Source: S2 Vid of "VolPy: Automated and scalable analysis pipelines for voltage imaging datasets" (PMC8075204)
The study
The authors present software for processing movies of neurons that carry fluorescent voltage indicators. It corrects motion, finds neurons in summary images with a neural network, and extracts from each neuron a denoised trace, spike times and slower subthreshold activity.

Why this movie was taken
It shows the processing of one in vivo recording from layer 1 of mouse neocortex. Neurons express Voltron, an indicator with reversed polarity (brighter at lower voltage, so a spike is a dimming in the raw signal). Three panels show the same field side by side: left, the movie after motion correction; middle, the movie with baseline removed; right, a movie reconstructed from the software's output. Recordings of this type were made at 400 frames per second with a field of 512 x 128 pixels. There is no clock or scale bar; playback speed relative to real time, and whether the signal is inverted in the middle and right panels, are not stated.

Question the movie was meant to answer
How does the movie rebuilt from the software's output compare with the recording, and where and when does signal appear in each panel?

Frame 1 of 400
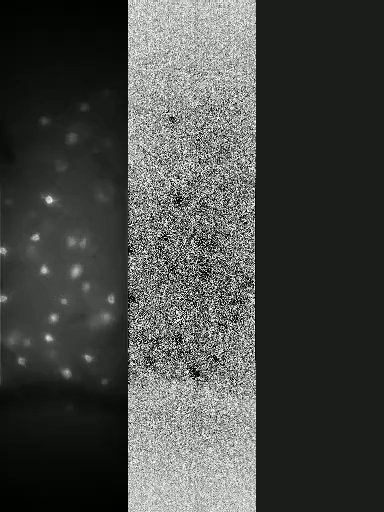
Layer 1 neurons, which in mouse neocortex are almost all inhibitory interneurons, carry Voltron in their membranes. Voltron pairs a voltage-sensing rhodopsin with a bound fluorescent dye: depolarization makes the rhodopsin quench the dye more, so a spike dims the cell for a few milliseconds, about one or two frames at 400 per second. Slower synaptic input shifts the brightness more gently. The test is whether the software can recover these small changes from each neuron.

Two to three dozen somata stand out in the corrected movie. A few show a brighter rim, as expected of a membrane label, while blurred ones probably lie out of focus. Their resting fluorescence shows where the indicator is, not who is firing. With baseline removed, photon noise dominates the labelled zone, and soma-sized dark patches coincide with several neurons. The patches tend to be darker where the resting fluorescence is higher, so they may be a constant offset left by the baseline step rather than voltage; one frame cannot say which cells are displaced from their own level. The display polarity of this panel is not stated.

The reconstruction is uniformly blank, so the software assigns no visible activity to any neuron at this moment.

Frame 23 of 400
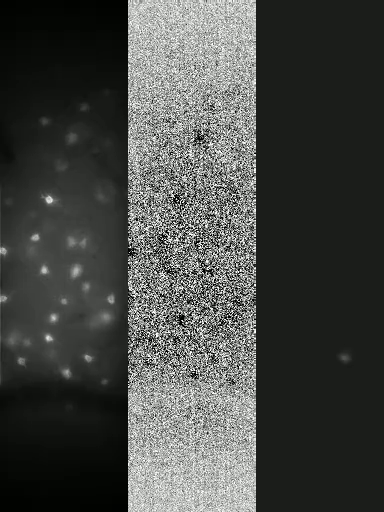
Many layer 1 neurons climb out of a shared low level as the software opens its first event. With baseline removed, about half of the somata sit below their own usual brightness until about frame 20, most clearly the lower-edge soma, the left cell of an adjacent pair and the bright soma to the left of that pair. By frame 23 most are back near their usual level, which fits shared slow input. The blurred upper neuron moves the other way and becomes prominently dark. The brightest neuron also looks dark, but it does so steadily, so this is an offset of the baseline step and not a sign of its voltage.

The reconstruction stays blank through frame 17. A soma then appears at frame 18 and strengthens to frame 23: it is the compact soma just beside and above the lower-edge one. With baseline removed, this neighbour rises slightly above its own level over the same frames, so the two panels agree in direction. A rise of about 15 ms at the native rate outlasts a single spike; it could be depolarization building toward firing, or a waveform the software draws ahead of a spike.

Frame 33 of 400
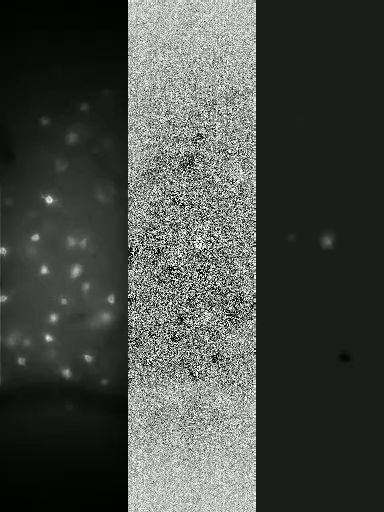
The neighbour of the lower-edge soma fires. With baseline removed it jumps at frames 26 and 27, about 5 ms at the native rate, on top of a weak depolarization. In the corrected movie the same soma dims by about 5% at that moment, as Voltron should during a spike. The two processed panels are therefore inverted: bright means depolarized, dark means hyperpolarized.

The reconstruction gives this spike a far longer course: it strengthens from frame 18, peaks at frame 26, is almost gone by frame 30 and lies below background by frame 33. The recorded soma shows only a shallow dip after frame 30, so the drawn build-up and undershoot may be an average spike shape and not this spike's own voltage.

Meanwhile most somata depolarize together. The left cell of the adjacent pair and the third soma, to its left, rise furthest above their usual levels. Shared excitation would explain this, although the tissue between somata brightens too, so some of it may be scattered or out-of-focus light. The paired neuron appears in the reconstruction at frame 26 and is strong by frame 33; the third soma is just detectable.

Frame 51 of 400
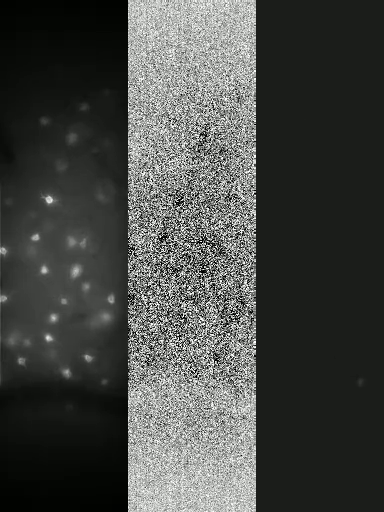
Three layer 1 neurons spike in sequence during a shared depolarization. The left cell of the adjacent pair peaks at frame 34, the third soma to its left at frame 40, about 15 ms later, and a small, dim cell at the lower corner of the labelled group at frames 48 and 49. Each is also bright at those frames with baseline removed, and the third soma dims by about 7% in the corrected movie, so location, sign and timing agree. The pair's left cell and the third soma were well above their own levels before firing, so each spike rides on slow depolarization, which many other somata share until about frame 48. By frame 51 the shared rise is fading.

In the reconstruction the third soma nearly vanishes by frame 45 and lies below background at frames 46 to 48, although the recorded soma stays at or above its usual level over most of that time. That undershoot is therefore better read as part of a stereotyped waveform than as afterhyperpolarization. The slow depolarization under the spikes has no counterpart in the reconstruction.

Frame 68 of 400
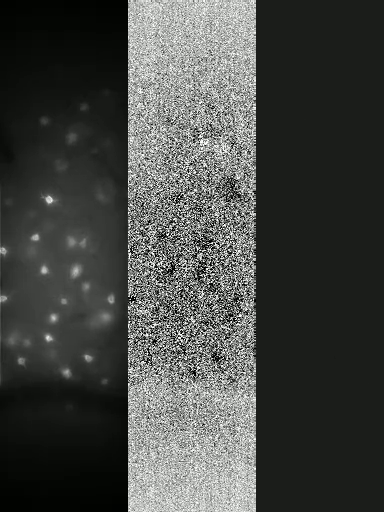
The imaged neurons enter a quiet spell: the small corner cell's transient is over by frame 54, and no neuron appears in the reconstruction through frame 68, about 37 ms at the native rate. With baseline removed, most somata are near their usual levels, the shared depolarization having ended by about frame 57. The third neuron is an exception and stays below its own level, so it is probably mildly hyperpolarized after its spike and the shared rise.

The strongest moving signal is vascular. A dark, elongated segment glides along a curved path past the blurred upper neuron and down toward the faint, ring-like cell, where it makes the broad dark patch seen from about frame 62. A bright segment follows behind it on the same path and brightens the upper area by frame 68. Since this panel is inverted, the bright segment is tissue passing less light, as absorbing red blood cells would cause, and the dark one is probably a stretch of vessel with fewer of them. Membrane voltage would stay with a soma and not travel. These signals should not be read as neural activity, and the reconstruction rightly leaves them out.

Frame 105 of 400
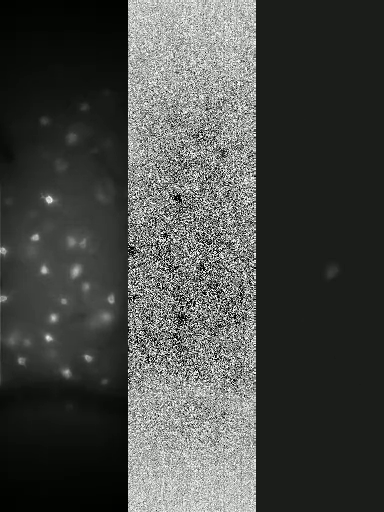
Activity returns after the quiet spell, and two neurons spike almost together: the small corner cell at frame 77 and a soma in the lower middle of the group at frame 79, about 5 ms apart. Both begin in the reconstruction around frames 69 to 71. The middle soma is strikingly bright at frame 79 with baseline removed and dims by about 4% in the corrected movie, so the panels agree. Shared input or chance could align the pair. The corner cell's second spike follows its first by 28 frames, 70 ms at the native rate, and the software draws it with nearly the same shape and size as the first. The reconstruction thus marks spike times with a fixed waveform for each cell.

The brightest neuron brightens briefly at about frames 67 to 72, strongest at 69, but is not reconstructed. This may be a missed spike or a short depolarization.

After a blank from frame 88 to 99, the large soma below the adjacent pair appears at frame 100 and strengthens by 105. It was slightly below its usual level near frames 87 to 93 and is above it by 105, so it is depolarizing. The blood-flow signal fades by about frame 84.

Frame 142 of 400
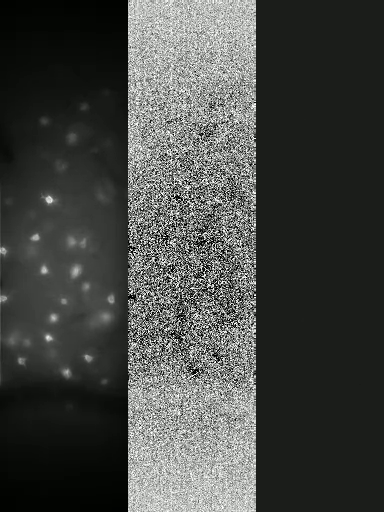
The large soma below the adjacent pair spikes at frame 108 and then stays depolarized for a while. With baseline removed it jumps at frames 108 and 109 while dimming by about 5% in the corrected movie, remains bright to about frame 113, and is back near its own level by frame 117. This slow return, some 20 ms at the native rate, fits afterdepolarization or continuing excitation; a second spike hidden in it is possible. The reconstruction follows with a smooth tail that ends at frame 116. No afterhyperpolarization is evident.

No reconstructed signal is seen from frame 117 to 142, about 65 ms. Over the first part of that spell most somata lie slightly above their usual levels, with the adjacent pair and the neighbour of the lower-edge soma clearly depolarized yet silent. The lower-middle soma is the main exception, staying below its level until about frame 123. Depolarization of this size is evidently not sufficient for a spike. By frame 142 the group has returned to its usual level.

The reconstruction shows none of these slow shifts, in keeping with a display of spikes alone.

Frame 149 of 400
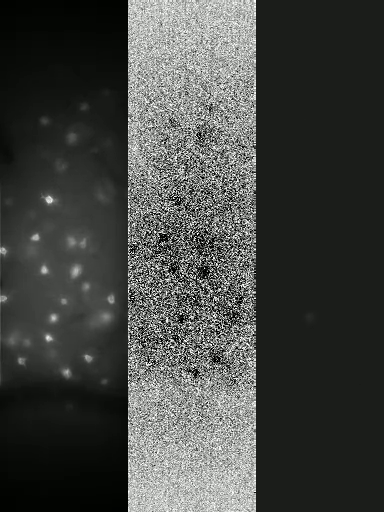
Layer 1 neurons swing negative together, and the software opens an event in one of them. With baseline removed, nearly all somata fall from their usual level within a few frames after about frame 142. By frame 149 the third neuron is furthest down, and the large soma, the adjacent pair, the lower-middle soma and the lower-edge soma are clearly below their own levels. In this inverted display that means shared hyperpolarization, which new inhibition or withdrawn excitation could cause. The corrected movie supports the sign, since the somata become slightly brighter, whereas a loss of light would dim them. The tissue between somata shifts in the same direction but less, so scattered or out-of-focus fluorescence probably contributes. Sideways motion is not a likely cause, as the somata are not displaced; a change of focus is harder to exclude.

The reconstruction is blank through frame 147, then the lower-middle soma that was active near frame 79 appears faintly. The recorded soma is still strongly dark, so it is not depolarizing yet. The software's waveform for this cell starts with a flat step about eight frames before the spike, which would place the spike some 20 ms later.

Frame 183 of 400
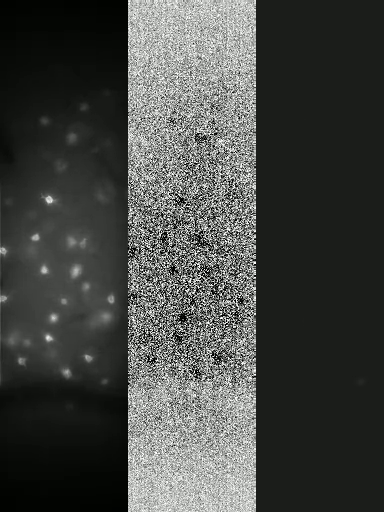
The lower-middle soma fires from within the shared hyperpolarization. With baseline removed it is far below its own level until frame 153, jumps above it for about three frames (155 to 157, some 7 ms at the native rate), then sinks back by about frame 163. The corrected movie shows a matching dimming of about 3%. The neuron was probably pushed to threshold by a fast excitatory input of its own, since its neighbours stay down. The reconstruction places its peak at frame 156 and ends at frame 164, showing the spike but not the negative level beneath it.

The shared state is deepest near frame 166, when most somata are below their usual levels, and it then eases unevenly: the large soma is back by about frame 172 to 177, while the third neuron, the adjacent pair and the lower-edge soma remain low. Such cell-by-cell recovery fits synaptic input better than a uniform change of light. At frame 179 the small corner cell starts its third transient, still faint at frame 183.

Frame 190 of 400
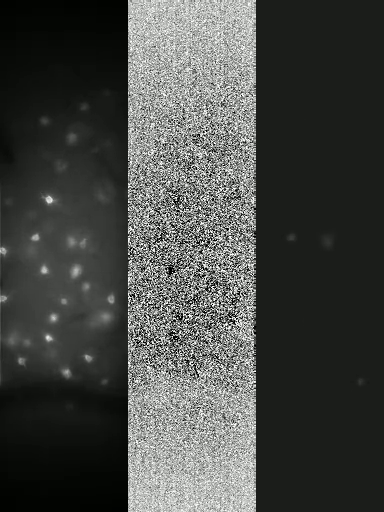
The shared hyperpolarization lifts from most layer 1 neurons, and three of them have spike waveforms under way as it does. With baseline removed, the average soma crosses back to its usual level at about frame 187 and is above it by frame 190. The small corner cell spikes first, at frame 187, its third event. The left cell of the adjacent pair and the third neuron, which lies level with it to the left and last fired at frame 40, appear together in the reconstruction at frame 186 and strengthen through frame 190. Both recorded somata are rising as well, from below their levels at frame 183 to above them at 190, so the panels agree. Release from shared inhibition or common excitation could be carrying both toward firing; these two were also depolarized together before their first spikes, near frames 34 to 40.

The lower-middle soma reaches its usual level by frame 190, but the soma left of the large one stays below its own. One cell lagging this way argues against a simple recovery of illumination.

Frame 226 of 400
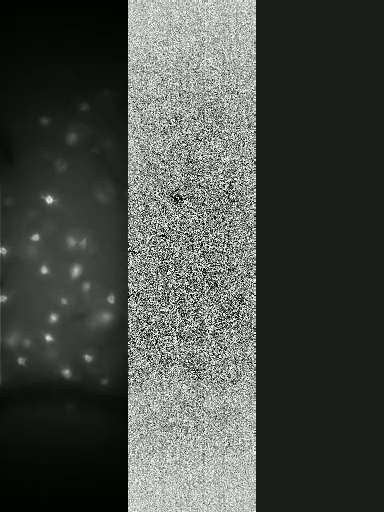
The left cell of the adjacent pair and the third neuron spike together, their reconstructed peaks falling on the same frame, 194. With baseline removed the third neuron is strikingly bright at frame 194 and the pair's left cell at 193 and 194; both dim in the corrected movie. They fired 15 ms apart near frames 34 to 40, and their slow voltages rose together both times. Shared excitation is the simplest cause. Gap junctions are another: they are common between layer 1 interneurons in slices, where they promote synchronous firing [PMC4987578].

The reconstruction then dips below background, to frame 202. The recorded third neuron instead stays above its usual level through those frames, so the dip belongs to the drawn waveform and is not evidence of afterhyperpolarization.

From frame 203 to 226 the reconstruction is blank, yet the neurons are not at rest. Almost all somata lie above their usual levels, with the soma left of the large one, the large soma and the neighbour of the lower-edge soma clearly so by frame 226. The group is thus depolarized together without reconstructed spikes.

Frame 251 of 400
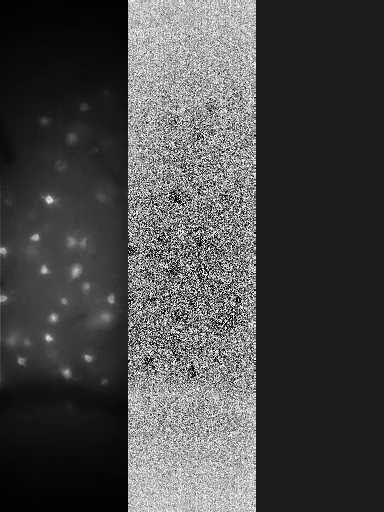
Layer 1 neurons reach their most strongly shared depolarization of the movie so far, and the software assigns a spike to none of them. With baseline removed, the average soma peaks at about frames 228 to 234. The left cell of the adjacent pair, the third neuron, the soma left of the large one, the lower-edge soma and its neighbour rise furthest. The tissue between somata brightens less, and the unlabelled edge of the field stays flat, so this is not a general display change. From about frame 247 the level falls, and by frame 251 the average soma is only slightly above usual.

The reconstruction has been blank since frame 203, about 120 ms at the native rate, and no soma shows a spike-sized jump with baseline removed either. The silence therefore looks real and not merely undetected. A slow depolarization can fail to trigger spikes if it stays below threshold, if it comes with strong shunting inhibition, or if it is partly background light shared by all cells. The last is possible because the tissue between somata moves with them.

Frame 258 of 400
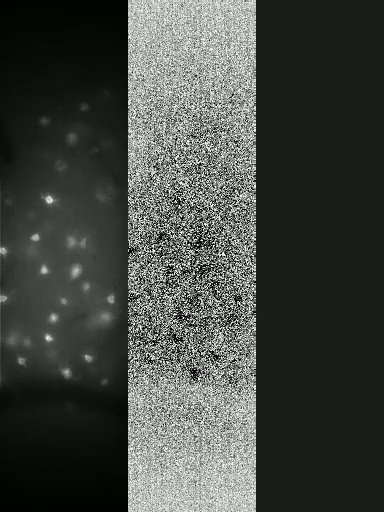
The shared depolarization reverses, and layer 1 neurons pass below their usual levels together. With baseline removed, the average soma crosses its own level at about frame 255. By frame 258 the lower-edge soma, the left cell of the adjacent pair and a bright lower soma are clearly dark, the large soma and the third neuron less so, while the soma left of the large one and the brightest neuron are still near their usual levels. Inverted Voltron signal falling this way means hyperpolarization, as in the state that began near frame 142, and the differences between cells fit synaptic input of unequal strength.

The whole swing from peak depolarization takes about 25 frames, 60 ms at the native rate. That is gradual, as expected of slow inhibition or fading excitation, and much slower than any spike. Single-frame changes in the brightest neuron are no larger than the flicker of photon noise and should not be counted as events. The reconstruction remains blank, now for 140 ms.

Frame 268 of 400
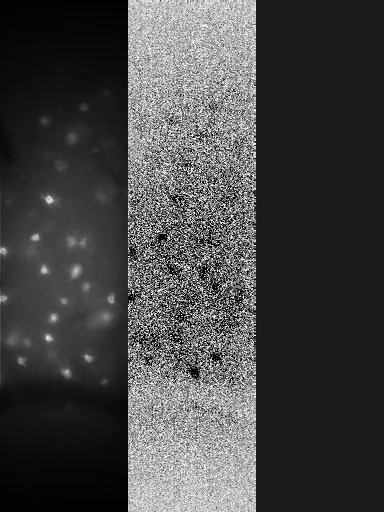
Shared hyperpolarization deepens in layer 1. With baseline removed, the lower-edge soma and its neighbour fall furthest, followed by the third neuron and the large soma. The left cell of the adjacent pair is clearly dark throughout, and its right partner and the bright lower soma are down as well. The brightest neuron hardly takes part. If light were simply changing across the field, the brightest cell should show the change best, so its near absence favours cell-specific input.

The offsets persist over many frames and fill whole somata, so they are not photon noise, and they lack the paired dark and bright edges that sideways motion would leave. The corrected movie shows these somata brightening, as Voltron does on hyperpolarization. Slow inhibition could produce this: in juvenile rat slices most synapses between layer 1 neurons use both fast GABA-A and slow GABA-B receptors [PMC3893566]. Withdrawn excitation would look similar. The reconstruction stays blank, about 165 ms since frame 203, so it still omits these slow offsets.

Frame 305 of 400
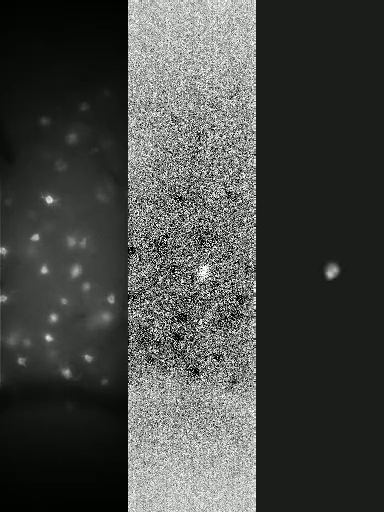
Layer 1 neurons pass the deepest point of their shared hyperpolarization, and the large soma below the adjacent pair is the first to fire as it eases. With baseline removed, the average soma is lowest at about frame 281, with the lower-edge soma deepest of all, and then recovers slowly. The brightest neuron dips only briefly near frames 274 to 280. The large soma is still well down at frame 293, is near its own level by 299 and spikes at frames 304 to 306, dimming by about 4% in the corrected movie. The reconstruction, blank since frame 203 (about 235 ms at the native rate), begins this event at frame 297 and peaks at frame 305, so location, sign and timing agree.

Waning inhibition or returning excitation probably let this neuron reach threshold; post-inhibitory rebound is also possible. Recovery is again uneven: at frame 305 the third neuron is above its usual level, while the lower-edge soma and several lower cells are still below theirs. This fits synaptic input better than a uniform change of light.

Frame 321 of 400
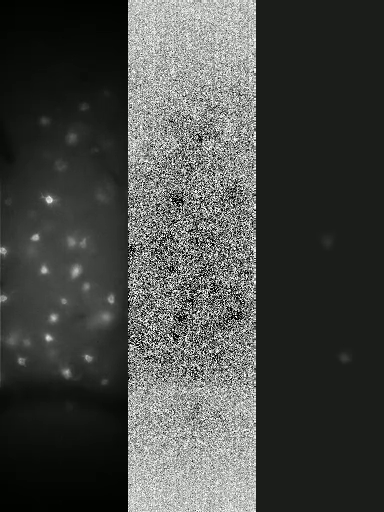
The large soma below the adjacent pair comes down from its spike but stays depolarized before settling. With baseline removed, its sharp peak is over by frame 307, yet the soma remains above its own level until frame 315, about 20 ms at the native rate, and is near that level or slightly below it to 321. A similar slow return followed its spike at frame 108. Afterdepolarization or continuing excitation would explain it; strong afterhyperpolarization is not seen. The reconstruction draws a smooth decay that ends at frame 313.

Two other neurons then begin events. The left cell of the adjacent pair appears in the reconstruction at frame 318, and the neighbour of the lower-edge soma at frame 320, its first event since its spike at frame 26. Both have recovered from the shared low state and lie near or above their usual levels.

Recovery remains uneven: the average soma is back at its usual level by about frame 320 and the lower-edge soma is slightly above it, but the lower-middle soma is still clearly hyperpolarized and unreconstructed.

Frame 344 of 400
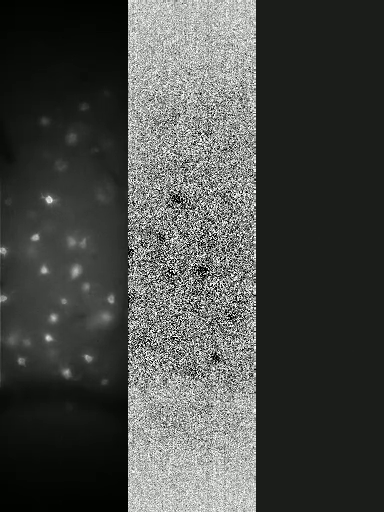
Three layer 1 neurons spike in quick succession. The left cell of the adjacent pair peaks at frame 326 and the neighbour of the lower-edge soma at frames 327 to 328, about 5 ms apart or less; the small corner cell follows at frame 334, its fourth event. All three are bright at those frames with baseline removed, and the first two dim clearly in the corrected movie. Shared drive with different delays could order them, but so could chance.

The neighbour of the lower-edge soma then drops below its own level from frame 332 to 344, at least 30 ms at the native rate, while the average soma is slightly above usual. This is recorded voltage and not only drawn waveform, so it is the best candidate here for afterhyperpolarization. The dip after its spike at frame 26 was much shallower, so the after-response varies. The reconstruction gives both spikes the same undershoot, ending this one at frame 336: it draws one fixed shape per cell and omits what differs between events. From frame 340 it is blank.

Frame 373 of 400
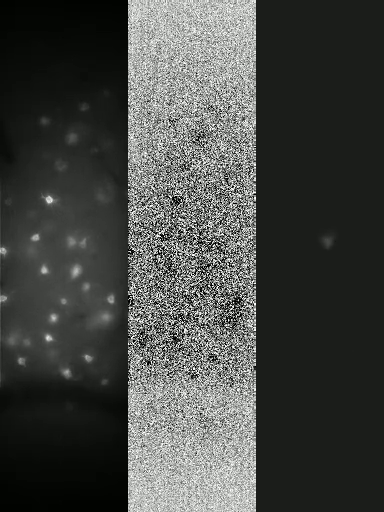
Layer 1 neurons share another depolarization, and the left cell of the adjacent pair fires near its end. With baseline removed, the average soma is highest at about frame 351. The lower-middle soma and the soma left of the large one rise furthest but are assigned no spike. The pair's left cell itself swells from frame 353 to 364, strongest at 359, and this slow bump is not reconstructed either. After settling near its own level it jumps at frames 370 and 371, a rise of only a frame or two, and the corrected movie dims at the same time.

The reconstruction, blank from frame 340 to 362, opens this fourth event at frame 363, peaks at frame 371 and is already falling at 373. Its gradual 20 ms build-up does not match the abrupt rise recorded here, so it is the cell's standard waveform and not its voltage approaching threshold.

By frame 373 the shared depolarization is ending and most somata are back near their usual levels.

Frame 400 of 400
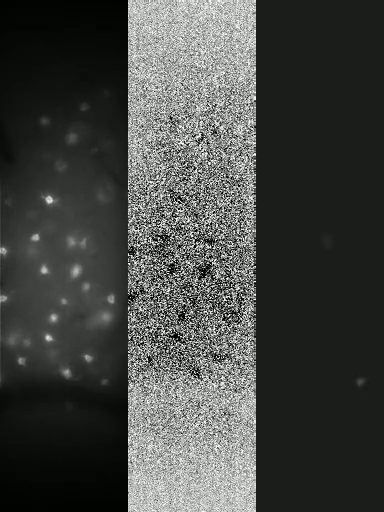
Layer 1 neurons drift below their usual levels together once more, but less deeply than near frames 166 and 281. With baseline removed, the average soma crosses its level at about frame 375 and is lowest near 391. The large soma and the third neuron are furthest down, about half of the somata take part clearly, and the small corner cell hardly does. Weaker shared inhibition or a loss of excitation would fit, as before.

The left cell of the pair finishes its fourth spike waveform slightly below background by frame 379; the recorded soma does fall below its level then, though the shared drop probably contributes. After a blank from frame 380 to 392, the small corner cell starts at frame 393 and is close to the peak of its fifth event at 400, with the recorded soma rising too. The pair's left cell opens a fifth waveform at frame 400.

Overall, the reconstruction shows brief, fixed-shape spike waveforms in single neurons. It discards noise, blood flow and the slow shared voltage swings that the baseline-removed recording contains.

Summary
Layer 1 neurons, in mouse mostly inhibitory interneurons, report membrane voltage through Voltron. In the corrected movie a spiking soma dims, by about 2–7% in the five larger cells, as the same soma brightens in the other two panels. Those panels are therefore inverted: bright means depolarized. At the native rate, 400 frames span one second.

Six neurons carry 16 complete spike events. The left cell of the adjacent pair fires at frames 34, 194, 326 and 371; the third soma, to its left, at 40 and 194; the large soma below the pair at 108 and 305; a lower-middle soma at 79 and 156; the neighbour of the lower-edge soma at 26 and 328; and the small corner cell at about 49, 77, 187 and 334. The corner cell and the pair's left cell are starting again at frame 400.

Beneath the spikes, most somata swing together: below their usual levels in frames 1–20, 142–187, 255–320 and 375–400, and above them in between, most strongly at 190–250. Shared inhibition alternating with excitation could do this. The cells differ in size and timing, which argues against a uniform light change, and sideways motion is negligible. The tissue between somata follows at roughly half the size, so background fluorescence contributes, and a focus change is not excluded. Dark and bright segments moving along a curved path near frames 33–84 are blood flow.

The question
The reconstruction agrees with the recording on where and when spikes occur: at all 16 events the same soma is bright with baseline removed within a frame or two. It does not reproduce the voltage. Within each cell every event has nearly the same shape, about 17 frames (40 ms) at most, so the slow build-up and the undershoot are a fixed waveform placed at each spike. The recorded peaks last only two or three frames, and what follows varies: lasting depolarization in the large soma, a long dip in the lower-edge soma's neighbour after frame 328. Noise, blood flow and the slow shared swings are all left out; the panel is blank from 203 to 296 while the group moves from its highest to its lowest level. One brief brightening of the brightest neuron at frame 69 may be a missed spike. Steady darkness over bright somata in the middle panel is a display offset. Accuracy cannot be fully judged without electrical recordings.

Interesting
First, the shared low states recur, with troughs near frames 11, 166, 281 and 391, or every 275–390 ms (about 2.6–3.6 Hz). Oscillations of 3–5 Hz are known in single cortical neurons of awake mice [PMC10280807], and 1–5 Hz breathing-locked rhythms in mouse prefrontal cortex [PMC5368652]. Four troughs cannot establish a rhythm, so confidence is low to moderate. Recording respiration and a voltage-insensitive fluorophore, then blocking GABA receptors locally, would separate network, breathing and optical causes.

Second, spikes do not simply follow the shared level. The strongest shared depolarization (208–250) has none, while the lower-middle soma fires at 156 from near a trough. Across all 16 events, firing is not aligned to the shared level or to its rise beyond chance. Private inputs to each cell may decide when it fires; confidence is low with so few spikes. Longer recordings, with background subtracted around each soma, would test this.

Third, the pair's left cell and the third soma fire 15 ms apart near frame 34–40 and on the same frame at 194, and their slow signals match more closely than most pairs do. Shared input or gap junctions, which synchronize layer 1 interneurons in slices [PMC4987578], could link them, but the left cell also fires without its partner at 326 and 371. Confidence is low. Spike cross-correlation against shuffled data, followed by paired recordings, would test it.

